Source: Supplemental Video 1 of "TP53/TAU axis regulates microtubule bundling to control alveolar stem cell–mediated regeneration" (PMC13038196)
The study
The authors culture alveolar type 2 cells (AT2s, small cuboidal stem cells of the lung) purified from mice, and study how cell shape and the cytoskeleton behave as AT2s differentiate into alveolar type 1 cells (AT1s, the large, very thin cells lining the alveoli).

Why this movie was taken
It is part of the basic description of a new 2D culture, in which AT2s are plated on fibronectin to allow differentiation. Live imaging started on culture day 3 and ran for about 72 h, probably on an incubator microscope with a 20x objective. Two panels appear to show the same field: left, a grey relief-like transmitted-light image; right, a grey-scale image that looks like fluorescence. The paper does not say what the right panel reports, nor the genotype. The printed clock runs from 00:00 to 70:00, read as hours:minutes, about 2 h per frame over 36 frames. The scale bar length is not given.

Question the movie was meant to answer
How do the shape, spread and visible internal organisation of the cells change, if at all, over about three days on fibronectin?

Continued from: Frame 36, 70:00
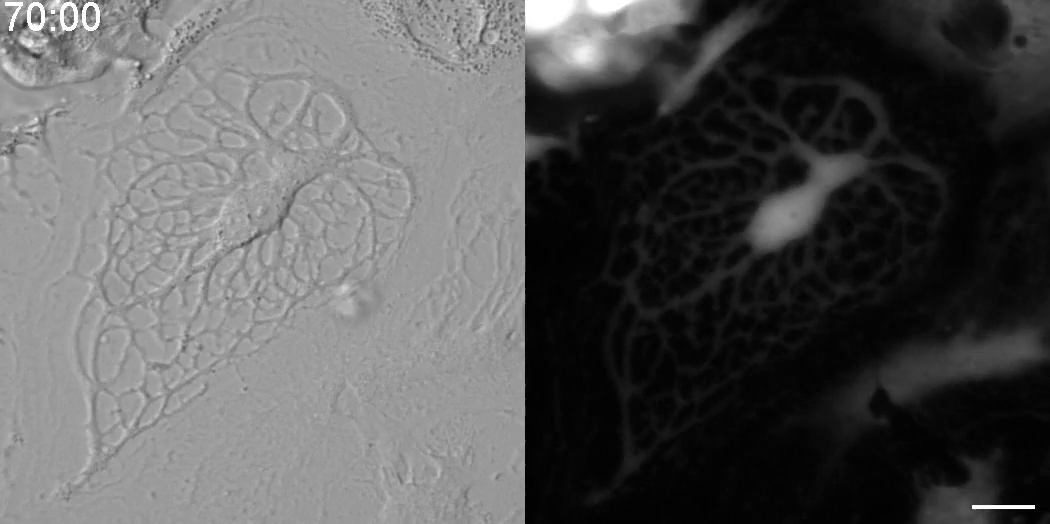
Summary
Alveolar type 2 cells on fibronectin can leave their cuboidal form by spreading thin sheets, which adhesions probably anchor and actomyosin reshapes. Many cells here were already flat at 00:00. A thick cluster persisted throughout, but its strong-signal area roughly halved and its edge flattened. The flat cells did not simply widen. They contracted into concave edges by 10:00, re-spread by 14:00, and a gap open in one granular sheet from 24:00 widened to 30:00 and resealed by 34:00.

The central granular cell changed most. From 16:00 its core drew in behind a faint peripheral arc, leaving arms around signal-poor windows by 20:00, which then partly refilled. By 40:00 it had narrowed into a core with two beaded tails, and by 50:00 it had re-spread on one side. From 54:00 cords multiplied, and by 70:00 a slender nucleated body sat within a mesh roughly 40% larger in outline than at 60:00. Faint loops advanced first and cords filled them later, while free-ended arms also linked up, so a thin front and fusing branches probably both contribute. Signal generally followed cell thickness.

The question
The movie answers this partly. It clearly shows that shape and organisation change: the central cell goes from a flat granular sheet (00:00, 10:00), through an arm-and-window form (20:00, 40:00), to a compact core within a broad lattice (60:00–70:00). Spread is dynamic and reversible rather than steadily increasing, as the neighbours' repeated contraction and re-spreading shows. Windows are not unique to that cell: a cell at the field's edge had them by 02:00, the former strap cell by 40:00, and cells at the margin and beneath the cluster by 60:00, though none in view built so complete a lattice. The cuboidal-to-flat step largely preceded imaging. Without a scale length, fate markers or an identified signal, the movie cannot give absolute areas, cytoskeletal organisation or AT1 conversion.

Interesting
1. The central cell builds a polygonal cytoplasmic lattice. Signal in many of its windows falls to the level of bare substrate, so they are true holes or films too thin to detect. In the study's Supplemental Video 3, a different cell has a similar lattice; moving comet-like spots, probably growing microtubule ends, run along its cords, and some windows there hold faint signal crossed by fine filaments, favouring films in that cell. The lattice is certain; its mechanism is not. Membrane labelling with electron microscopy would distinguish holes from films. Faster imaging of microtubules, F-actin and myosin II, with blebbistatin, would test tension against branch fusion.

2. The same cell's body loses many of its dark granules. Their density there is about half the earlier level by the mid-50s hours and stays low, while the granular sheet near the cluster remains visibly granular, so focus alone is unlikely to explain it. If they are lamellar bodies, this could mark loss of AT2 character. I am moderately sure of the loss, since some may have moved into the lattice, and unsure of their identity. LysoTracker, which marks lamellar bodies in AT2 cells (PMC3840660), or LAMP3 imaging with SFTPC and AT1 markers would test this.

3. Thick, lobed, almost signal-free cells come and go near the cluster and central cell. They may be contaminating macrophages that clear debris or influence spreading. But a round ball that was brightly labelled at 22:00 appears to have lost its signal by 24:00 while keeping its form, so dying cells that leaked their label are a real alternative. I am fairly sure they lack signal, but not of their identity or effect. CD45 and CD68 staining with a death dye, then depletion or add-back, would test this.

